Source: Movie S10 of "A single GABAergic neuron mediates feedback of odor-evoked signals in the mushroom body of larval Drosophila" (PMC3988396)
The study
The authors map GABAergic neurons that innervate the calyx, the input (dendritic) region of the mushroom body, an odor-memory centre, in the Drosophila larval brain, and use calcium imaging to study one of them, the larval APL neuron.

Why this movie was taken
It is part of the odor-response tests. It shows branches of the larval APL neuron in one calyx of a wandering third-instar larva while a puff of pentyl acetate is given. GCaMP3, a calcium indicator that brightens when calcium rises, is driven by NP0732-GAL4. MB247-LexA drives LexAop-GAL80 as a precaution to keep GCaMP3 out of Kenyon cells, the intrinsic mushroom body neurons. Single panel, spinning-disc confocal, 40x air objective. This is the false-colour version of Movie S9, so colour stands for GCaMP3 intensity; the colour key is not given. A companion pair shows the same calyx, in a slightly different plane, with ethyl acetate. The general protocol is 2 s rest, 2 s odor, 2 s recovery; frame interval and scale are not stated, and no clock is visible in the frames supplied.

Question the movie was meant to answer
Does calcium in the larval APL branches in the calyx change around the odor puff, and if so, when and where?

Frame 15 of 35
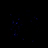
The larval APL neuron is just beginning a calcium rise in this plane of the calyx. Through frames 1–14 it was quiet: this display stayed blank or showed a few stray specks, and raw GCaMP3 fluorescence of the same trial (Movie S9) only drifted down by about 12% by frame 13, as slow bleaching would do. Frame 15 brings scattered faint spots, denser on one side, and raw fluorescence steps up about a third above rest on every side of the arbor. Dark areas here still hold resting branches, because the display cuts off low signal.

In the calyx, projection neurons bring odor signals onto Kenyon cell dendrites in synaptic glomeruli. In larval reconstructions, the single GABAergic APL neuron of each hemisphere receives Kenyon cell synapses in both lobes and calyx, but contacts Kenyon cells only in the calyx, so it can carry lobe activity back there (PMC5856778). GABA released there would restrain Kenyon cells and keep odor codes sparse and distinct.

Pentyl acetate tests whether odor recruits this neuron. Excitation should open calcium channels or calcium-permeable receptors and brighten GCaMP3. A rise throughout the arbor would suggest shared drive, isolated rises local input. Calcium alone cannot show GABA release or separate lobe from calyx input.

Odor onset is unmarked. If the 35 frames span the 6 s protocol evenly, this first step falls about 0.4 s into the odor.

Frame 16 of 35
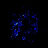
The larval APL neuron is taking up calcium across its whole calyx arbor, extending the small step of frame 15. GCaMP3 now reveals many branches that the display had hidden, forming a patchy ring around a still-dark centre, and raw fluorescence nearly doubles over rest. Several earlier spots keep their places and the arbor does not shift, so calcium entry explains this better than a focus change.

The absolute signal is strongest on the side that was already denser, with a few hotspots. Those branches are also the brightest at rest; relative to rest, the opposite side rises at least as much. The hotspots are therefore mostly places with more indicator or more branch in focus, and not clear sites of stronger entry. Both sides rise together, which favours a shared drive, probably depolarization spreading through the neuron and opening calcium channels. Projection neurons or Kenyon cells activating many glomeruli together could look the same.

If the 35 frames span the 6 s protocol evenly, this falls about 0.6 s into the odor, which fits an odor response that began by frame 15.

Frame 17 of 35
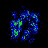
The larval APL neuron is still gaining calcium throughout its calyx arbor, and this step is larger than the last: raw GCaMP3 fluorescence climbs from about 90% to nearly 160% above rest. GCaMP3 rises on every side of the ring, including branches on the weaker side that were barely visible one frame ago. The strongest sites grow out of the earlier hotspots, which were also brightest at rest, so they stay ahead in signal without rising earlier. Their fixed positions further weaken a focus shift as the cause, and no travelling front is resolved.

This fits sustained depolarization shared across the arbor, with indicator content and the amount of branch in focus shaping most of the patches. GCaMP3 responds slowly, so calcium itself probably climbed earlier and more steeply than the signal shows.

The centre stays largely dark despite the broad rise, as it was at rest, which makes silent resting branches there less likely. Probably few APL branches cross it in this plane, perhaps because Kenyon cell neurites occupy it.

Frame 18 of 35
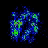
The larval APL neuron is still loading calcium, but the rise is slowing: raw GCaMP3 fluorescence goes from about 160% to about 190% above rest, less than half the previous step. GCaMP3 climbs at the leading hotspots, one of which appears to move into a higher intensity band. On the weaker side, several patches reach roughly the level the leading side showed one frame ago. The ring's outline barely expands, so most of the labelled arbor in this plane is already recruited.

The weaker side is not catching up after a delay. Relative to rest, both sides grow by about a fifth in this frame, and neither began later. The brighter hotspots largely reflect more indicator or more branch in focus, since opposite branches show an equal or greater relative rise. This in-step climb fits a common depolarization better than separate local inputs with different delays, though synchronous inputs remain possible.

Faint signal edges inward, but the core stays dark; blur from brighter branches could explain that. No region shows a sustained fall, so calcium entry probably still outpaces clearance.

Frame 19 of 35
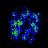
The larval APL neuron has passed its calcium crest: clearance by pumps, exchangers and buffers now slightly outpaces entry. Raw GCaMP3 fluorescence falls from about 190% to about 175% above rest, with a small loss in every part of the arbor, far more than baseline fluctuation. In the display GCaMP3 dims modestly at patches on both sides of the ring, while the innermost leading hotspot nearly holds its level and a few small sites brighten slightly. The patches keep their positions, so a focus shift is not needed to explain the dimming.

The climb took about four frames from the last quiet one, roughly 0.7 s on the assumed even timing. The odor would then still be present, suggesting that drive is easing through adaptation of olfactory neurons, inhibition upstream or calcium channel inactivation. An earlier-ending puff would look the same. Dimming on both sides fits waning shared drive; the innermost hotspot lags its neighbours by only a few percent, too little to argue for different calcium handling.

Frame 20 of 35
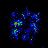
The larval APL neuron is now clearly losing calcium across its calyx arbor, so the dimming in the last frame was the start of a decline and not fluctuation. GCaMP3 falls on all sides of the ring: outer branches on the weaker side drop back, faint signal between patches thins, and the lower leading hotspot shrinks. Raw fluorescence drops to about 140% above rest, so the arbor is still strongly loaded. Loss on every side at once fits a shared drive that has weakened, leaving pumps, exchangers and buffers to outpace entry.

Inner and outer parts of the main hotspot both dim, by similar fractions of their rise, although its outer part still keeps a bright patch. The innermost part, which had nearly held its level, now follows the rest of the arbor, so there is little sign of lasting entry or slow clearance in the hotspot. Isolated spots that hold or brighten could be local activity, slight movement or noise.

Because GCaMP3 releases calcium slowly, calcium itself probably began falling before the signal did. On the assumed timing, odor is still present, so the response looks transient, though the puff's true end is unmarked.

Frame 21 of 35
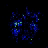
The larval APL neuron is still shedding calcium across its calyx arbor, in a step about as large as the last. In the display GCaMP3 falls most at the leading hotspots: the lower one drops to the low end of the scale, and the main one loses its highest level and breaks into small spots. Branches opposite dim too, and haze around the core clears, supporting its origin as blur. The dark display overstates recovery, because it hides low signal: raw fluorescence is still about twice its resting level, more than half of the peak rise.

This arbor-wide loss suggests that the shared drive has weakened further or stopped, leaving clearance to dominate. The fall is slower than the rise: three frames after the crest, less than half of the signal is lost, whereas the climb went from near rest to crest in four. That is reasonable for GCaMP3 at roughly 0.17 s per frame, so the decline could still begin with odor present.

A few isolated points barely change while their surroundings dim. The clearest one rose with the response, so it is not fixed signal; brief local delay or noise could explain it. Remaining signal keeps the ring pattern.

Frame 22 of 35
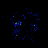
The larval APL neuron is part-way through recovery, with clearance by pumps, exchangers and buffers still ahead of any entry. In the display GCaMP3 falls again on every side of the ring: the lower leading hotspot fades to faint specks, and the opposite branches thin out except for one spot. Yet raw fluorescence remains about 75% above rest, roughly two fifths of the peak rise, so calcium is far from low; the display's cutoff makes the arbor look nearly quiet. The main hotspot remains the brightest cluster because it was brightest at rest and at the crest; relative to its own rise, it decays almost in step with the others.

The arbor is still brighter than at the first step in frame 15. The rise took about four frames, but after four frames of decline recovery is incomplete, with no sustained plateau or second rise so far. If GABA release follows calcium, inhibition in the calyx would probably weaken over a similar time, though calcium cannot show release.

Several isolated points that had held their level have dimmed or vanished and another has appeared, so flickering noise or brief local delays fit them better than fixed signal.

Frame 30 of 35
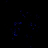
The larval APL neuron has finished most of its transient but does not settle back to rest. The display turns nearly dark from frame 23 to 24, when raw GCaMP3 fluorescence is still 40–50% above its pre-response level. The decline then slows and bottoms out near frame 27 at about 25% above rest. Bleaching would lower this figure, so the residue is real signal, probably calcium still being cleared or weak continuing entry.

From frame 27 to 30 GCaMP3 climbs again, to about 40% above rest, in most of the arbor and on both sides. In the display this appears as more faint spots near the two leading hotspots and on the opposite side. The change is small next to the odor response but many times larger than baseline fluctuation, and the arbor keeps its position, so flicker does not explain it.

On the assumed timing, odor ends near frame 24 and frame 30 is about a second into recovery. A weak rebound, odor-off input or spontaneous drive could each produce this late gain. Slight defocus or a drift in illumination could contribute, and one trial cannot separate these.

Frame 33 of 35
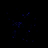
The larval APL neuron stays mildly above its resting calcium in this plane through frame 33. After the small gain of frame 30, raw GCaMP3 fluorescence slips from about 42% to about 32% above rest by frame 32, then edges up to about 40% in frame 33. The display shows the same order, faint in frames 31 and 32 and slightly stronger in frame 33. The brighter spot at the lower leading hotspot fades in frame 31 together with the rest of the arbor, so at least part of that change was shared and not local flicker.

The main hotspot keeps the steadiest faint signal, probably because it holds more indicator or more branch in focus. Other display spots come and go near the detection limit, but the whole ring remains visible in the raw fluorescence, so these are real branches of which only the brightest points pass the cutoff.

On the assumed timing, this falls late in recovery. No second response of odor size occurs, which fits the main drive having ended, yet weak input to APL or incomplete clearance probably keeps calcium slightly raised.

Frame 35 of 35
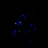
The larval APL neuron gains calcium again through the last frames, still far below its odor response. GCaMP3 brightens in successive steps at the main hotspot, where two small points reach a higher level, and also near the lower hotspot and on the opposite side. Raw fluorescence rises across the arbor to nearly 60% above rest, about three tenths of the peak rise. These sites match the branches that responded earlier.

The sparse, one-sided display resembles frame 15, but the arbor now carries more signal than at that first step. There was no dip below rest after the response, so this is not a simple return to baseline. Weak spontaneous or delayed input could explain it; slight defocus or drifting illumination is less likely but not excluded. The sharpest single points may be flicker, and the movie ends before a second response could be confirmed.

Overall, APL shows one large calcium transient shared across its calyx branches, in step on both sides, followed by incomplete recovery and small late gains. Odor is the likely trigger, but its timing is inferred and the source of drive stays unresolved.

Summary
Projection neurons bring odor signals to Kenyon cell dendrites in the calyx. The larval APL neuron is GABAergic; in reconstructions, Kenyon cells excite it in both lobes and calyx, and it contacts them only in the calyx (PMC5856778), where its feedback would keep their responses sparse. In this movie its calyx branches produced one large calcium transient. They were quiet through frame 14. GCaMP3 first rose at frame 15, by about a third in raw fluorescence of the same trial (Movie S9), spread visibly around a darker core at frame 16 and crested at frame 18, nearly three times rest. Decline began at frame 19. The display looks almost dark by frame 23, but raw fluorescence was still about 50% above rest, and it never fully returned: it bottomed about 25% above rest at frame 27, rose slightly to frame 30, and reached nearly 60% at frame 35.

If 35 frames evenly span the 6 s protocol, onset is near 2.4 s and the crest near 2.9 s, both within the odor window (2–4 s); decline begins about a second before odor ends. The rise probably reflects depolarization shared across the arbor, though synchronous local inputs could look the same.

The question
Yes, calcium changes, and broadly. GCaMP3 rises on all sides of the ring between frames 15 and 18, after 14 quiet frames, and falls from frame 19. Absolute signal is strongest at two hotspots on one side and weakest in the core, but those hotspots are also brightest at rest. Relative to rest, the opposite side rises as much or more, and both sides reach half-maximum within a tenth of a frame of each other. The arbor barely moves, which argues against a focus shift.

The link to odor is likely but inferred. No puff marker or clock is visible, and this single trial has no air control. The ethyl acetate movie of this calyx (S7) begins its rise at about the same frame, which supports a stimulus-locked response. GABA release was not measured.

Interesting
1. The bright hotspots mostly mark more indicator or more branch in focus, since the response scales with resting brightness. Confidence is high in the pattern, moderate in the cause. Co-express a calcium-independent red marker, label glomeruli, and map ΔF/F in one fixed plane for both odors.

2. Branches rise and fall in step, and decline begins before the presumed odor end. With ethyl acetate the signal is smaller relative to rest but keeps rising to about frame 20 and lasts longer. This could mean shared drive from Kenyon cells that adapts at an odor-dependent rate, or different odor delivery. Confidence is high in the shape, low in the mechanism. Record odor concentration over time, image lobes and calyx together faster, and silence Kenyon cell output.

3. Calcium stays above rest after pentyl acetate and creeps up late, while after ethyl acetate fluorescence falls back to or below its starting level. Lingering odor, rebound or spontaneous input are possible. Confidence is moderate that the late gain is real, low on why. Record longer, with air-only trials and repeats.

4. The core is dark at rest and at the crest, possibly because APL branches are sparse where Kenyon cell neurites pass. Confidence is moderate that signal is low there, low on why. A membrane-labelled APL, Kenyon cell counterstain and z-stack would test this.

